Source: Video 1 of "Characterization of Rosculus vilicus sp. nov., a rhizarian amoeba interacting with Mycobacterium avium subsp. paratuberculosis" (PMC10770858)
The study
The authors grow and describe a small free-living amoeba (trophozoites about 7 by 5 µm on average) from a cattle drinking trough, sequence its genome, and test how it behaves with Mycobacterium avium subsp. paratuberculosis (MAP), the bacterium responsible for paratuberculosis.

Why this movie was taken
It belongs to the infection experiment. Amoebae in PAS buffer were given MAP strain K10-GFP (10 bacteria per amoeba) for 2 h at 20°C, treated with amikacin for 2 h to remove extracellular mycobacteria, washed, then kept with unlabelled E. coli as food. GFP (green) marks the MAP; the amoebae carry no described label. Single panel, inverted fluorescence microscope. It was probably taken 4 h post-infection; a companion movie was taken at 72 h, and the match of file to time point is inferred from file order. Frame interval, clip duration and scale are not stated, and no clock or scale bar is visible in the frames supplied.

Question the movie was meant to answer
Where is the GFP signal relative to the amoebae, and how do the amoebae and the signal behave over time?

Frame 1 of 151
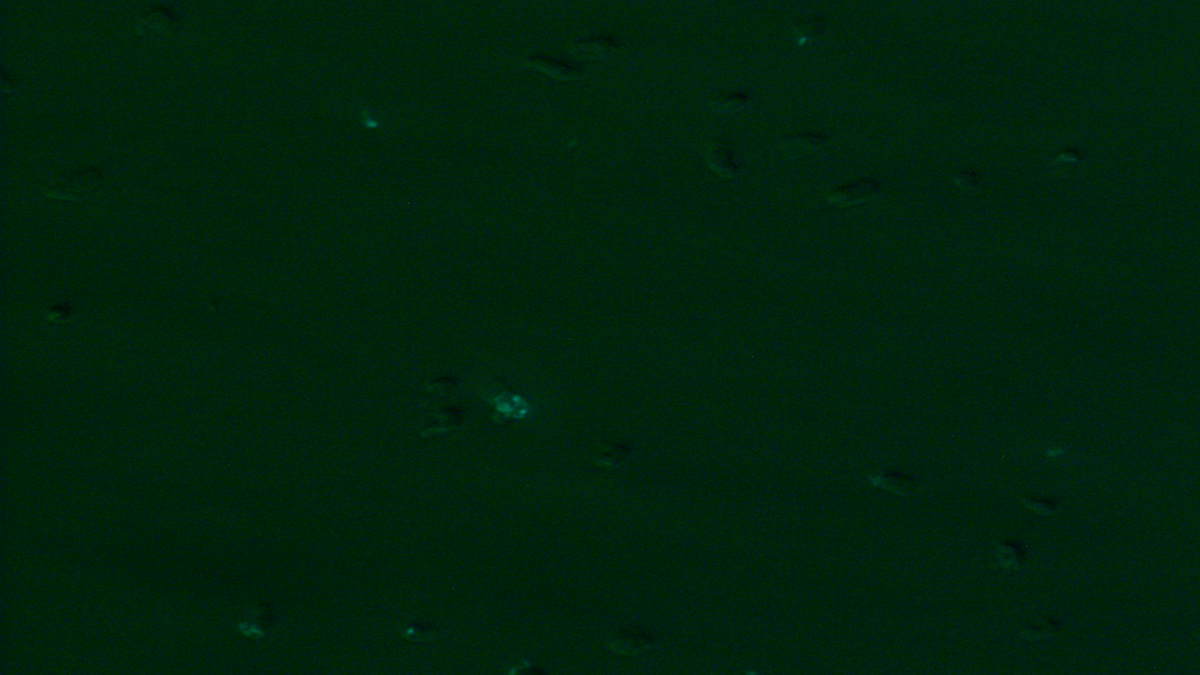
Rosculus vilicus is a small amoeba that feeds by crawling over a surface and engulfing bacteria into phagosomes, which normally acidify and fuse with lysosomes to digest the prey. MAP is a difficult meal: it has a waxy, lipid-rich wall, and in macrophages it can hold back phagosome maturation. Here GFP marks the mycobacteria, while the unlabelled amoebae show only as faint, shaded relief. The experiment asks whether the bacteria are carried inside the amoebae after amikacin treatment and washing, and whether the hosts still behave normally.

The population is unevenly loaded. Of the twenty or so amoebae visible, most show little or no GFP above background, several have one or two small foci, and one near the centre holds a compact cluster of bright foci separated by darker gaps. That pattern would fit many bacteria packed into phagosomes around unlabelled vacuoles, but a clump stuck to the surface, or a rounded, dying cell, could look similar. A few other GFP spots have no clear cell outline, so they may be leftover extracellular MAP, which amikacin can kill without removing. A single frame cannot separate internal from attached bacteria, nor does GFP prove viability; signal that travels with a crawling amoeba would strengthen the case for carriage.

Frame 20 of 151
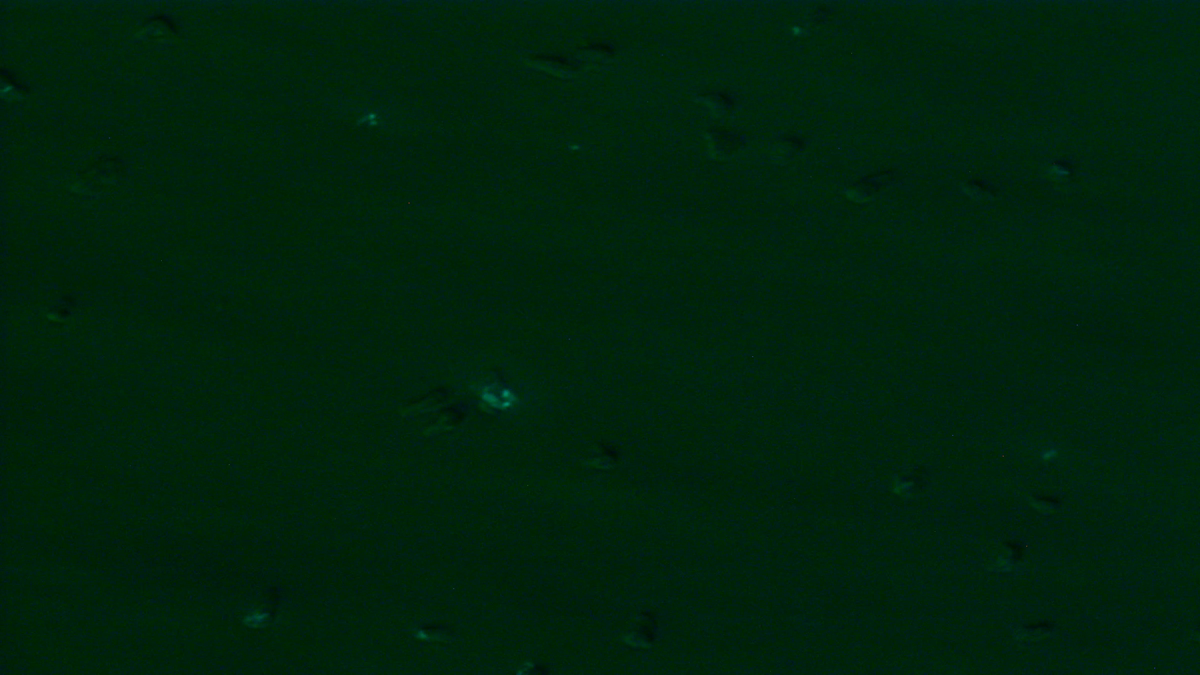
The amoebae are alive and crawling, and MAP travels with at least some of them. Neighbouring cells shift by about half a body length or less, each in its own direction, while others barely move; this argues against flow or stage drift and fits actin-driven pseudopod extension. On the right, the amoeba with GFP at one end advances and its signal advances too. The GFP-bearing cell near the upper right also keeps its focus as it shifts. This strengthens the case for carriage, although bacteria stuck to the membrane would travel the same way.

The heavily loaded central body creeps steadily toward its neighbours while its foci rearrange, as phagosomes would if stirred by moving cytoplasm. That makes an inert clump less likely, although rotation or a focus shift could also reorder the foci. By contrast, a small isolated GFP spot flickers almost in place, probably a free mycobacterium tumbling by Brownian motion. I see no uptake or release of MAP.

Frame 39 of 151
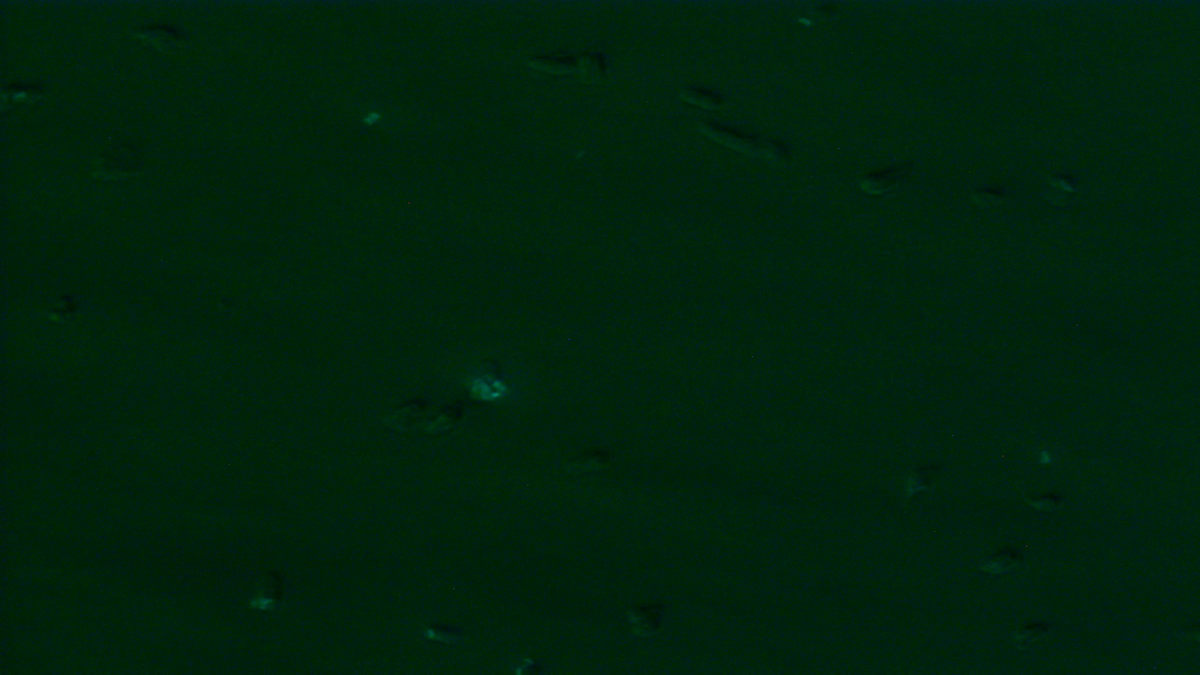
The amoebae keep crawling and changing shape, and MAP-loaded cells do so as well as those without visible signal. At lower left, an amoeba moves about a third of a body length and its GFP foci move with it, staying at one end. A cell entering at the left edge brings its signal along too. This adds to the case for carriage, though firm surface attachment still fits.

The central body keeps creeping, and its foci shift from an open arc to a rounder group around dark gaps, probably as phagosomes or vacuoles are jostled by cytoplasmic flow. Rotation remains possible.

Toward the upper right, an amoeba stretches toward a smaller neighbour until the two form one elongated profile. Contact or overlap is likeliest; the images do not establish fusion. Neither shows distinct GFP foci, so I see no sign of bacterial transfer.

Isolated GFP spots mainly turn nearly in place, and the faintest dims, perhaps leaving focus.

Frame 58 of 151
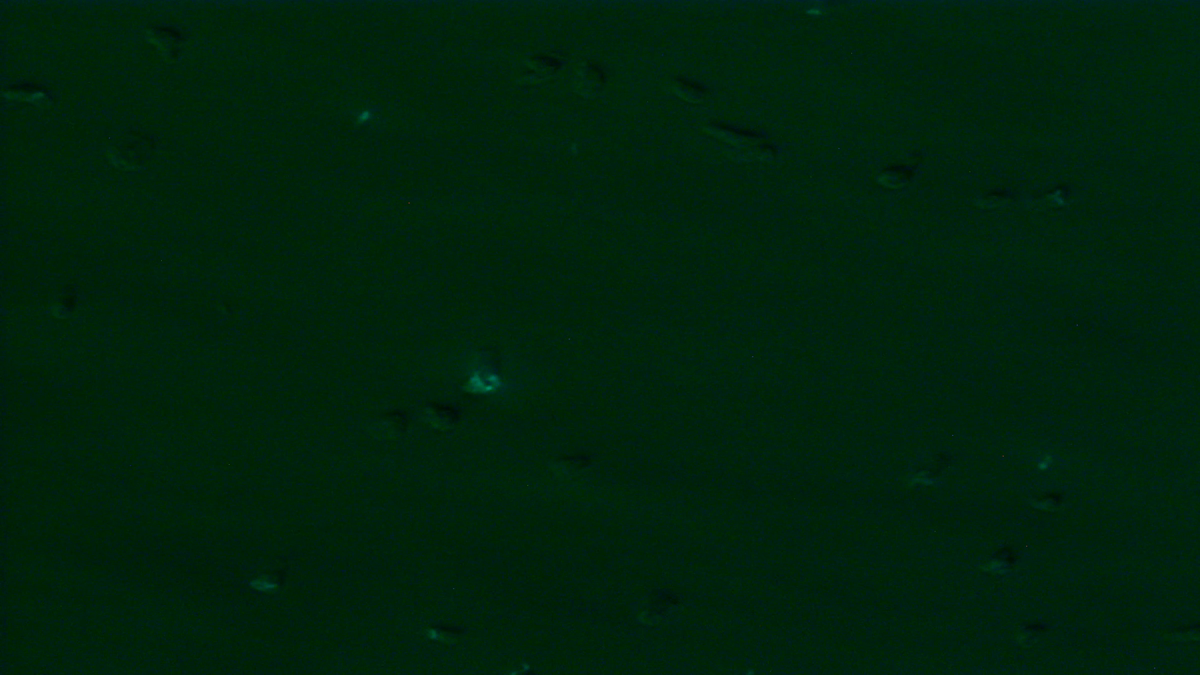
The amoebae keep remodelling their bodies, making and breaking contacts, and MAP cargo does not visibly hinder this. Beside the heavily loaded central body, two touching amoebae separate gradually as one withdraws, and another unlabelled pair near the top also draws apart. The two amoebae that met toward the upper right stay in contact, but the shorter one begins to slip along the flank of the longer one, so they remain two cells. No pair shows MAP passing between cells.

The lower-left amoeba advances while flattening, and its GFP stays with it throughout. At the upper right, a GFP-bearing cell gradually pushes a thin protrusion toward its neighbour over the second half of the interval, probably by actin polymerisation, while its focus stays at the opposite end. Signal that follows such shape changes favours carriage, though adhesion is not excluded.

In the central body, the foci regroup into a cup-like cluster, with faint, GFP-poor relief beside it. That relief may be the host's cytoplasm, with MAP packed at one end, but rotation or focus could contribute. A free GFP spot near an amoeba on the right is not taken up.

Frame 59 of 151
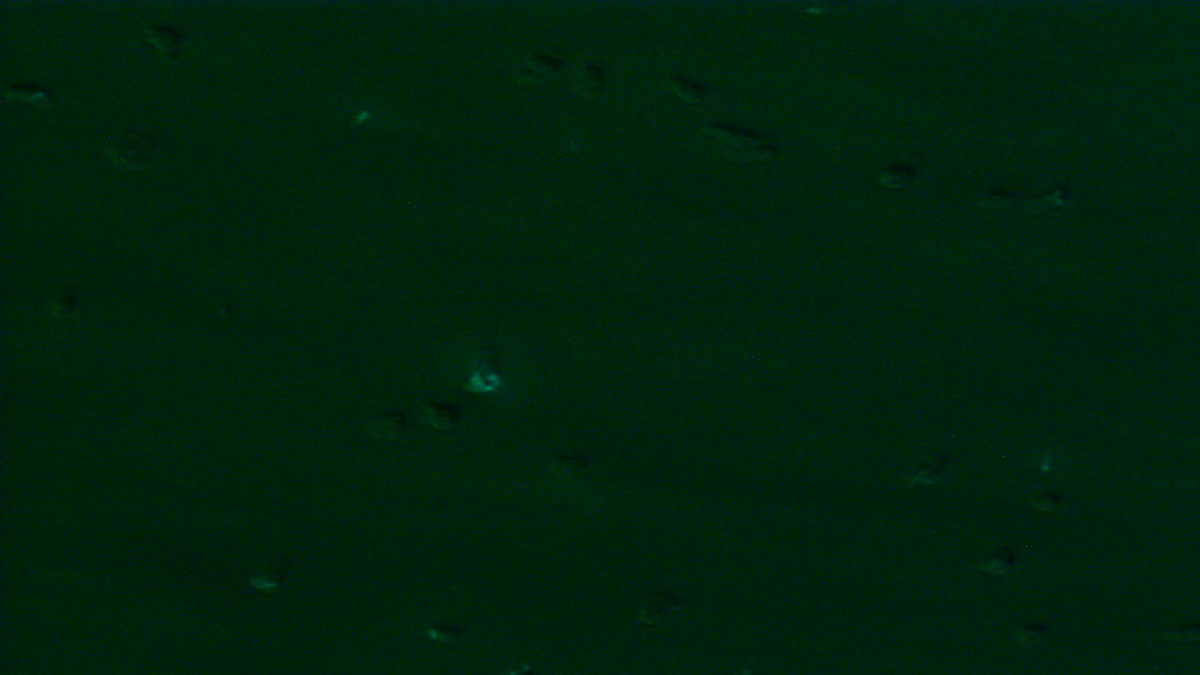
The GFP-bearing amoeba at the upper right continues to extend a thin pseudopod toward its neighbour. The protrusion was already there a frame earlier; its relief strengthens a little more and now almost spans the gap, while the cell body and its GFP focus hardly move. This is the slow extension of an edge and not whole-cell crawling, and actin polymerising under the membrane is the probable driver. The neighbour may contribute part of the bridge, because its own edge also seems to lengthen toward the gap.

The GFP focus stays at the end away from the neighbour, and no signal enters the bridge. That fits MAP held in the cell body behind an organelle-poor pseudopod, as is common in amoebae, but bacteria attached to the rear surface would look the same. Neither fusion nor MAP transfer is evident.

In the central body, the foci keep their arc around a dark gap, with no more change than in any other single step. Most other amoebae also hardly change.

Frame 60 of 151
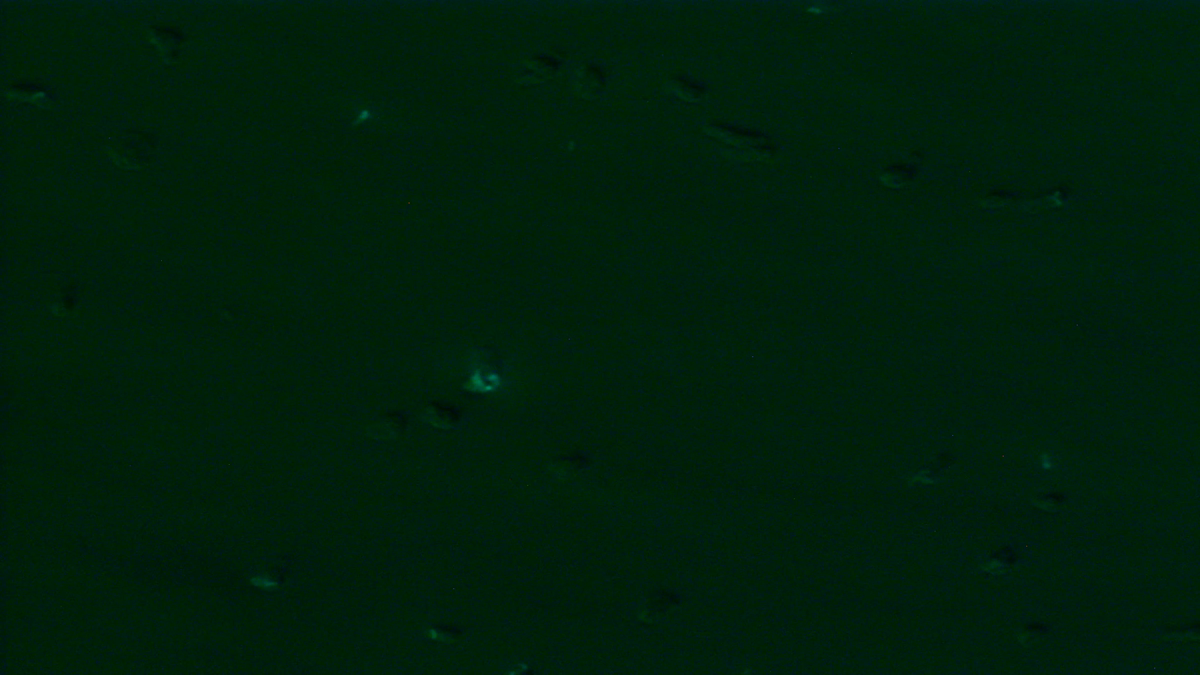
The amoebae and their MAP cargo hold nearly the same state over this single step, so pseudopod-driven crawling is slow compared with the frame interval. The lower-left amoeba keeps its GFP at the same end of the body, and the central body keeps its foci in an arc around a dark gap. The persistence of that arrangement does not tell slow internal stirring from slow rotation.

The bridge between the GFP-bearing amoeba at the upper right and its neighbour persists and is slightly firmer, as expected of a pseudopod that has been advancing gradually. The GFP focus stays at the far end, with no sign of MAP crossing.

Small free GFP spots change orientation or faintness almost in place while the amoebae stay put, as expected of unattached bacteria jostled by Brownian motion. The slight dimming affects the whole field, including the background, so it does not indicate GFP loss or digestion of MAP.

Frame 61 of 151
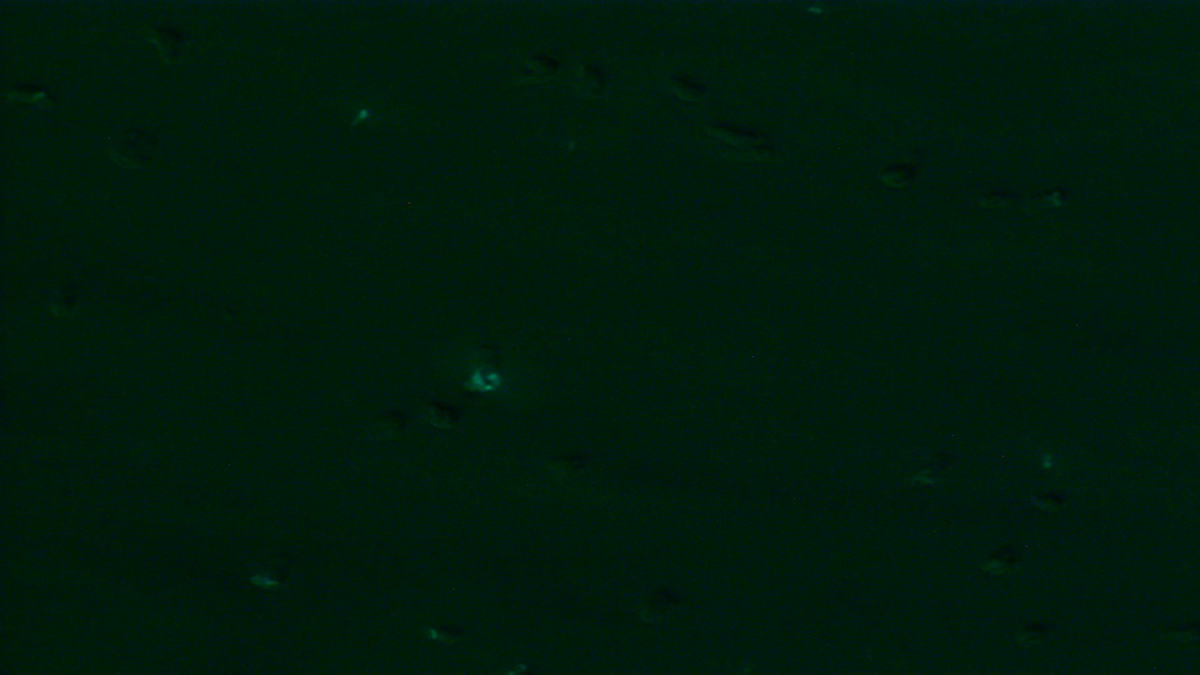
The amoebae and their MAP cargo again hold almost the same state, so neither crawling nor cargo rearrangement is resolvable over this single step. In the heavily loaded central body, the foci still form an arc around the dark gap. Whatever regroups them, internal stirring or rotation of the whole cell, is therefore slow compared with the frame interval, and small changes below the visible limit could still be adding up. The lower-left amoeba likewise keeps its GFP at one end.

At the upper right, the relief between the GFP-bearing amoeba and its neighbour is still traceable but fainter. Amoebae elsewhere lose contrast too as the whole field dims again, so this is not evidence that the presumed pseudopod is retracting. The GFP focus remains at the far end.

The free GFP spot at upper left changes outline slightly almost in place, probably by Brownian tumbling, and no MAP is seen being taken up or released.

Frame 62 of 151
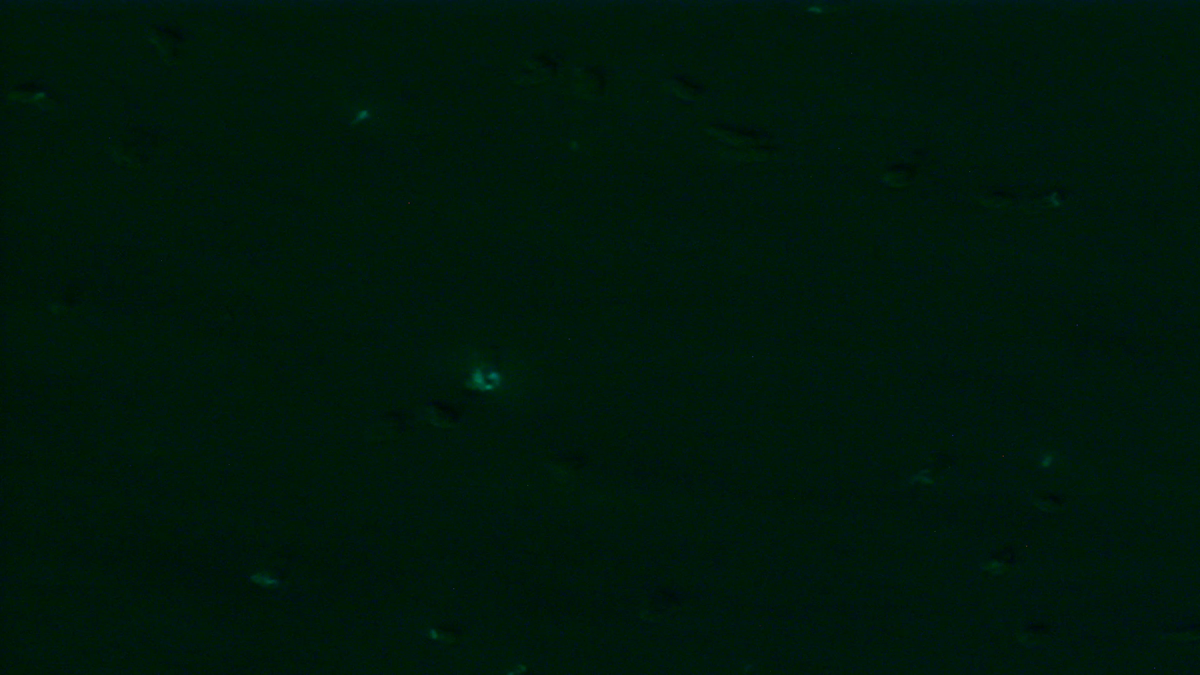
The amoebae and their MAP cargo stay in nearly the same state, with no crawling, uptake or release resolvable over this step. In the heavily loaded central body, the foci keep their arc around the dark gap, with only slight differences in the spacing between them. The bacteria therefore nearly hold their relative positions over this short span, as they would if lodged in phagosomes that the cytoplasm shifts only slowly, or stuck together in a clump that turns slowly.

The amoebae's shaded relief fades further while the GFP foci stay about as bright, including those at one end of the lower-left cell. This probably reflects less transmitted light, not flattening or detaching hosts, and GFP shows no sign of loss. The presumed pseudopod at the upper right is still faintly traceable, its GFP focus at the far end, so retraction cannot be judged.

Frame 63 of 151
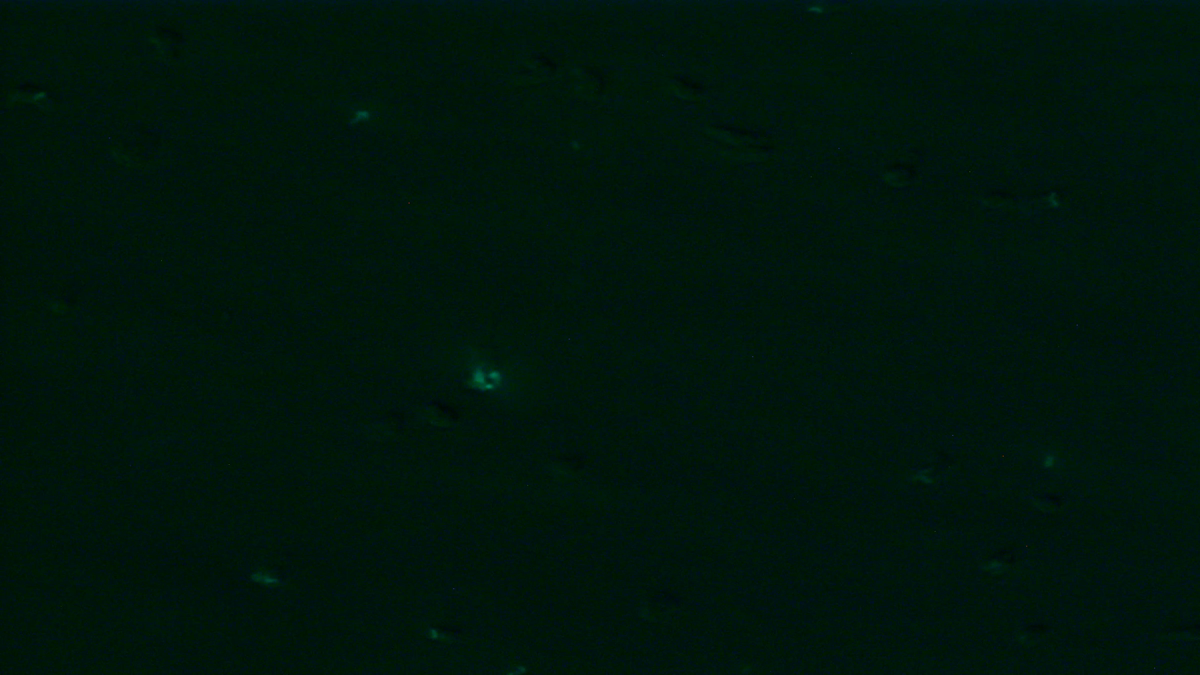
The amoebae and their MAP cargo show no resolvable crawling, uptake or release over this step. The lower-left amoeba keeps its elongated GFP signal with the same internal pattern, so its bacteria stay fixed relative to one another and to the faint host relief. This fits cargo held in phagosomes, but equally bacteria stuck to the surface.

In the central body, the foci still surround a dark gap, although the arc looks slightly more open on one side. A change this small could be cytoplasmic jostling, slight rotation or focus, so it does not count as a new rearrangement.

The free GFP spots are again the quickest to change. The one at upper left goes from a slanted streak to a flatter, bent outline, and the one at right becomes more compact, both nearly in place. Brownian tumbling of unattached or loosely tethered bacteria probably explains this, and it contrasts with the steadier signal in the lower-left amoeba.

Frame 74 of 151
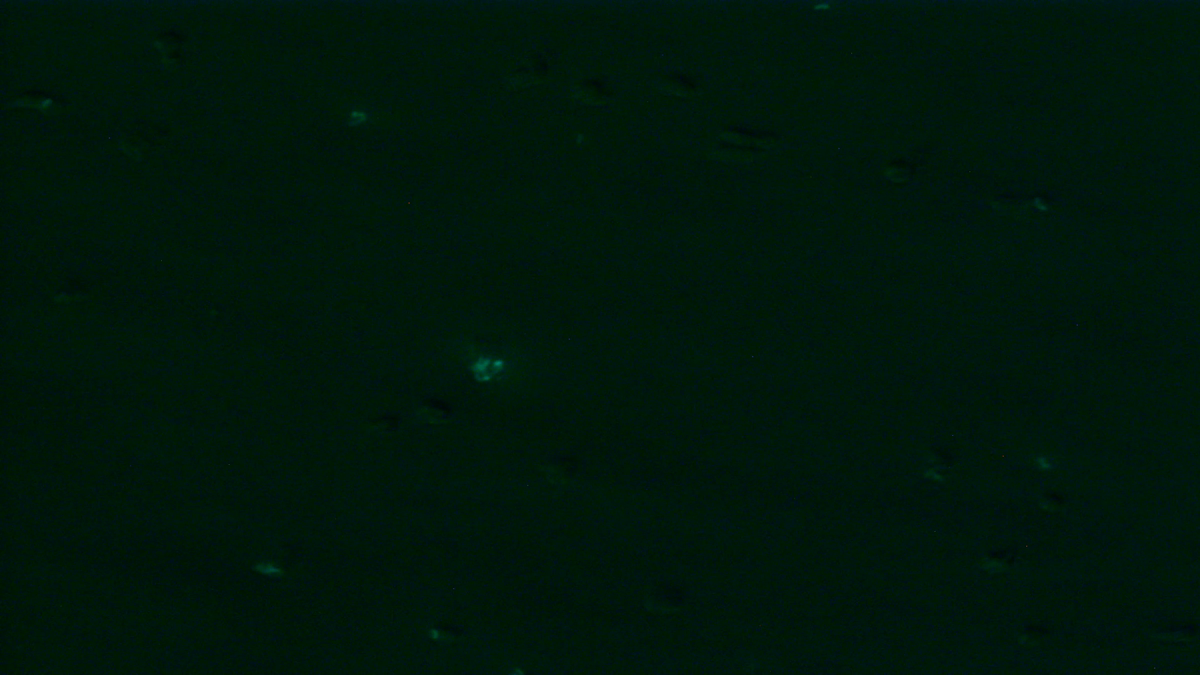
The GFP-bearing amoeba at the upper right is now pulling its rear in. Its MAP focus shifts gradually toward the neighbour it had reached, by about a third of a body length, while the front stays against that neighbour. After the earlier extension, this fits a crawl cycle in which actin pushes the front and myosin-driven contraction, known from other amoebae (PMC12139777), brings up the rear. The MAP trails, so rear-attached bacteria would move the same way.

The two unlabelled amoebae in contact toward the upper right now lie side by side, each with its own outline, as they slide along each other. They are therefore two cells in contact, not one fused cell.

Other carriers keep moving: the lower-left amoeba and the left-edge cell advance with their GFP, while the carrier at the bottom barely moves. With such different behaviours, stage drift cannot explain the movement.

The heavily loaded central body moves slightly away from its two neighbours, so its earlier approach was not sustained. Its foci open gradually into a looser group, one separating at the edge but staying with the cluster. Internal stirring or rotation could do this; MAP release is not evident.

